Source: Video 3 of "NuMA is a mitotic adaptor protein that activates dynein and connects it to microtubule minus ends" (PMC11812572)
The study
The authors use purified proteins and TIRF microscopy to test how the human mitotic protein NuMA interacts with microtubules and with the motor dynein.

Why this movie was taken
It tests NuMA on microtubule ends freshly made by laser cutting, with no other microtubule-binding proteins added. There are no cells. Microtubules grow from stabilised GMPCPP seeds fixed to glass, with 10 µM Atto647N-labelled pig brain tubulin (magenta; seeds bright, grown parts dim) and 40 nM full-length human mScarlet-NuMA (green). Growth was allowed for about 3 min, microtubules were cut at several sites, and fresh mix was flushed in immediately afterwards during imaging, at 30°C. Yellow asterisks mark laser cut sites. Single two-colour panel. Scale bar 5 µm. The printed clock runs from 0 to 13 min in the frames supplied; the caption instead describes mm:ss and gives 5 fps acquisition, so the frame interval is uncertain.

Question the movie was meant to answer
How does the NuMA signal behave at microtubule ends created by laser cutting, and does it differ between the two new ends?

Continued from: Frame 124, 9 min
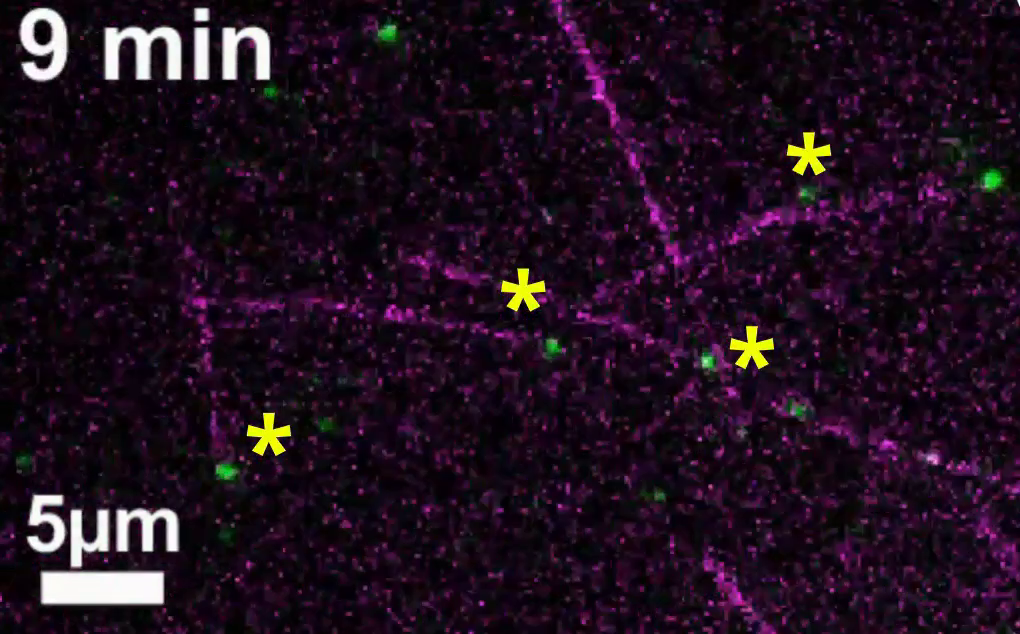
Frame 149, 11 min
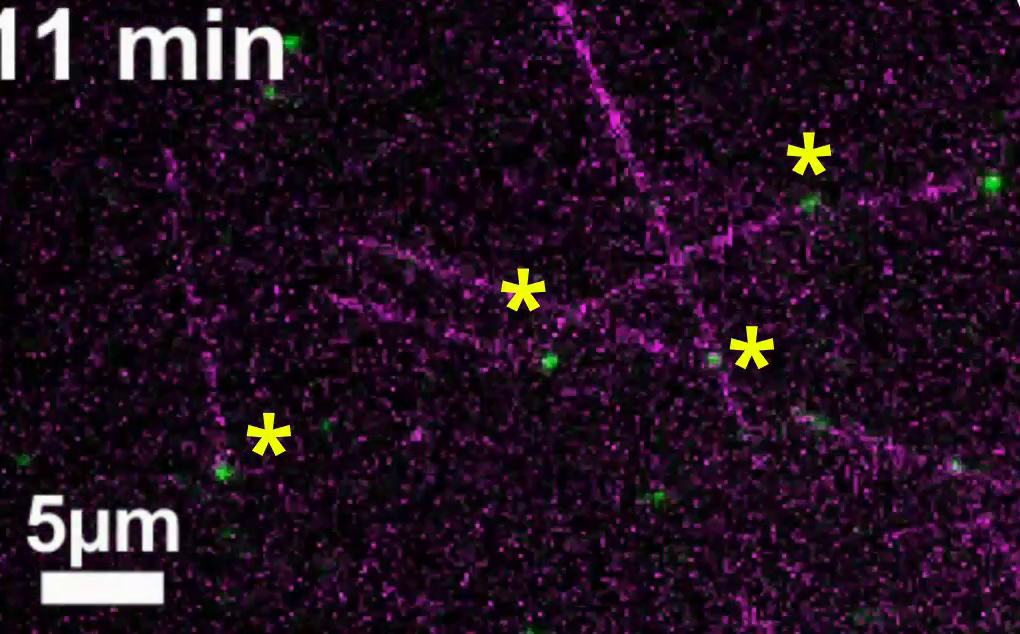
The plus ends go through another round of loss and growth while NuMA stays at the opposite ends, so both ends of one fragment can be compared directly. The central outer fragment's probable plus end, which had reached the isolated microtubule, retreats progressively by 5–6 µm, consistent with catastrophe. Its cut-facing NuMA spot remains bright, shifting less than 1 µm, so NuMA at the minus end does not prevent plus-end disassembly. Meanwhile, the neighbouring plus end advances about 2 µm without NuMA, the upper-right inner fragment's plus end grows up to the central fragment, also bare, and the isolated microtubule gains a further 1–2 µm while keeping NuMA at its cut-facing end.

The weak signal at the steep filament's plus-end tip recurs through about 10 min at nearly the same place and is faint by 11 min, so it may be a brief or surface-bound encounter rather than a cap. Beside that filament, the right-hand central NuMA spot looks weaker, so steady accumulation there is no longer clear. NuMA persists at both ends it marks on the upper-right filament.

The lower-right filament keeps its NuMA at the cut-facing, probable minus end, now elongated along the tip as if more than one cluster had bound. A second spot lies further along that lattice, so binding there may not be strictly end-specific, although filament crossings leave this uncertain.

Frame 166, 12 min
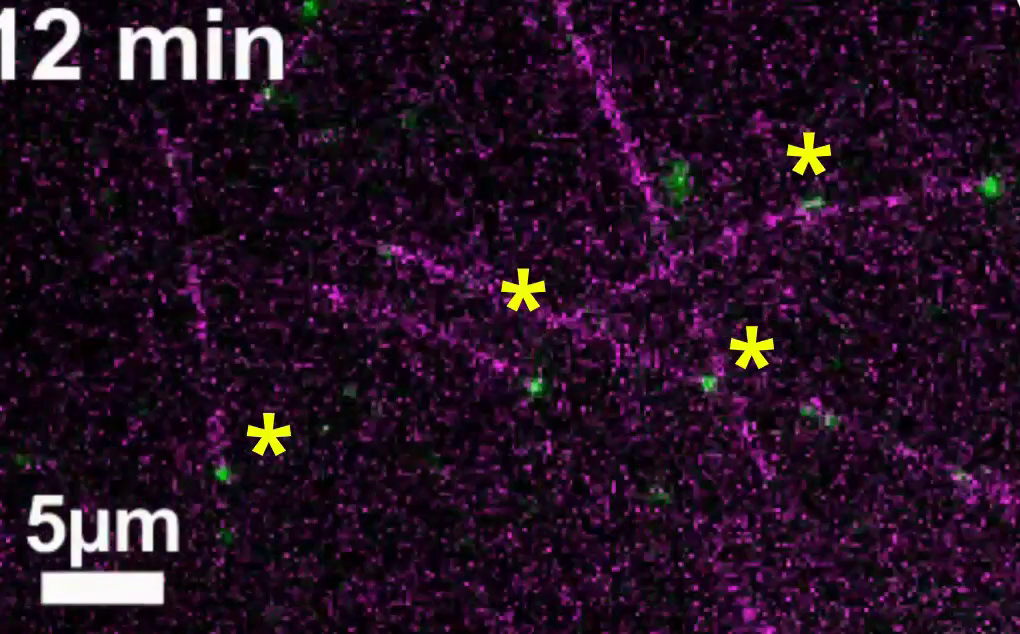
NuMA is still on the cut-made minus ends while nearby plus ends move independently. On the central outer fragment, the spot shifts gradually by about 1 µm, but mostly sideways and with little change in fragment length. The end is therefore pivoting with its NuMA, rather than growing or shrinking. This fragment's plus end has stopped its rapid retreat and regrown by well under 1 µm, suggesting a near-pause. The neighbouring plus end also changes by less than 1 µm. A weak NuMA signal has recurred on its last 1–2 µm since shortly after 11 min; it holds its place just behind the tip, so it may mark the lattice, the glass or weak plus-end binding.

The steep filament's extension lengthens by about 1.5–2 µm, past the place where its tip carried a weak NuMA signal, and the new tip is bare; that signal therefore did not track the plus end. The right-hand NuMA spot brightens again and briefly lies clearly to one side of this extension, further supporting binding to the central fragment's minus end. The earlier weakening was therefore probably fluctuation.

At the lower right, both NuMA signals persist, arguing against passing clusters, but the tip signal barely moves while its lattice fades, so attachment to glass remains possible.

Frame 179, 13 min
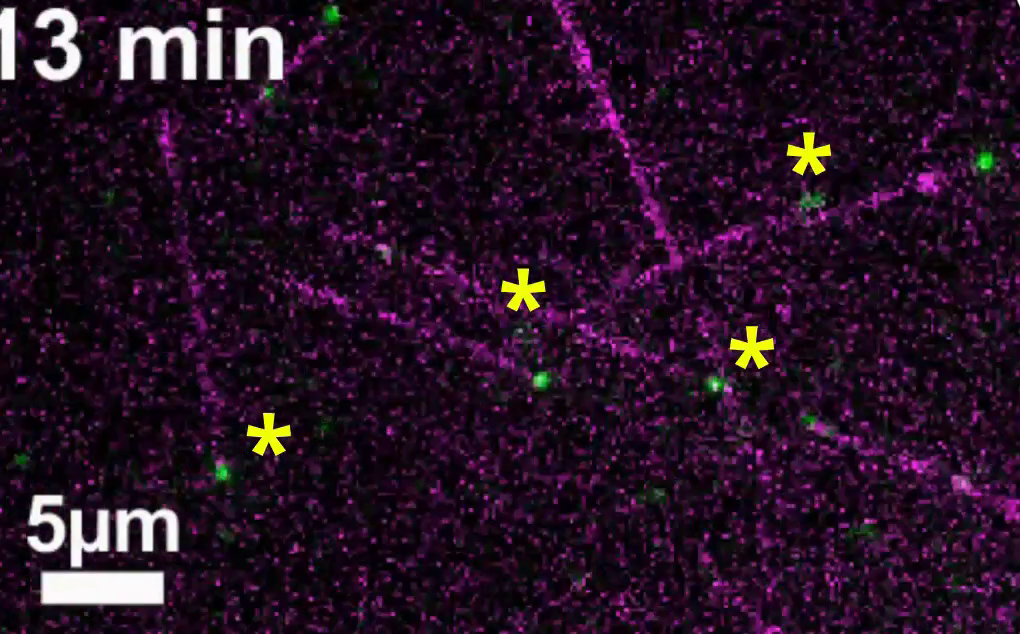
The plus ends resume their cycles while NuMA holds at the cut-made minus ends. The central outer fragment's plus end leaves its near-pause and regrows slowly by about 1 µm, consistent with rescue, while its cut-facing NuMA stays put and bright. The steep filament's extension does the opposite: over the last frames it fades back toward the right-hand central cut, probably another catastrophe although lifting from the surface would look similar, and NuMA there again stays in place.

The neighbouring plus end grows another 1–1.5 µm past its weak NuMA signal. That signal persists but stays where it was, so it does not track the plus end and is probably on the lattice or glass.

On the upper-right filament, the minus-end cap swings about 1 µm, while the cut-site NuMA sits just beside the lattice, as expected if the outer fragment's plus end has grown alongside the inner tip.

At the lower right, lattice again reaches the NuMA at the cut-facing tip, which is brighter than at 9 min, favouring microtubule binding over glass attachment alone. This filament's lost seed was on the cut side, so all five probable new minus ends now carry NuMA.

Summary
Tubulin grows from stabilised seeds into polar microtubules, and NuMA binds selected ends without dynein or other partners. At 0 min, NuMA caps seed tips that are probably minus ends, while the long, probable plus-end extensions are bare. Cuts are marked by 1 min. The caps on the isolated microtubule and both central seeds disappear with those seeds, probably through laser damage or detachment, and the new ends at first carry no clear NuMA.

NuMA loads onto two cut-made ends by about 2 min, the central outer fragment by 4 min, the fragment between the central cuts by 5 min, and the lower-right filament's cut-facing end by about 7 min. All five are probable minus ends and hold NuMA to 13 min, apart from lapses when a loose tip probably left the TIRF field. Meanwhile, plus ends grow, shrink by up to 5–6 µm and regrow, often passing the occupied minus ends. NuMA therefore appears to recognise an exposed minus-end feature that needs no seed, and minus-end NuMA does not prevent plus-end disassembly.

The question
NuMA accumulates on all five visible new, probable minus ends within minutes and stays there, while the facing probable plus ends remain mostly bare. The difference is clear at the upper-right and left-hand central cuts: at 5, 9 and 13 min NuMA stays on one fragment's tip as the opposing plus end grows alongside. The first 2 min frame shown, before loading, gives the bare starting state.

The movie answers the first part clearly and the second partly. Polarity is inferred from seeds and growth, few ends are visible, and there is no NuMA-free control here. Weak NuMA signals appear at or near two plus-end tips, on the steep filament (9–10 min) and the left-hand neighbour (11–13 min). Both stay put as the tips grow past, so the preference looks strong but not proven absolute. In other in vitro work, the NuMA C-terminus also prefers minus ends but can bind the lattice and plus ends (PMC11623564).

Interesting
1. *NuMA-bearing minus ends change length far less than plus ends.* The isolated microtubule's cut-facing end moves less than 0.5 µm from 2 to 13 min while its plus end changes by about 4 µm. NuMA may stabilise minus ends: a C-terminal NuMA fragment almost stops minus-end growth in vitro (PMC11623564). Pure minus ends are already fairly stable, however, and this movie has no comparison. Confidence: moderate for the observation, low for the cause here. Kymographs of cut ends across NuMA concentrations, including zero, would test it.

2. *Loading is slow and uneven.* New ends acquire NuMA minutes apart, and the right-hand central and lower-right spots strengthen gradually. NuMA may assemble cooperatively, or end structure may vary. Solution exchange and tips leaving the TIRF field also contribute. Confidence: moderate. Molecule counting, FRAP and NuMA lacking its self-assembly regions would help.

3. *NuMA also sits along the lower-right filament.* A spot was there at 0 min, before cutting, and one remains on the lattice at 13 min, moving with the filament. The same study's Video 1 shows similar spots part-way along some microtubules. It could mark lattice damage, a bundled neighbour's minus end or side binding. Confidence: low, because filaments cross. Polarity-marked, well-separated microtubules with deliberate lattice defects would distinguish these.

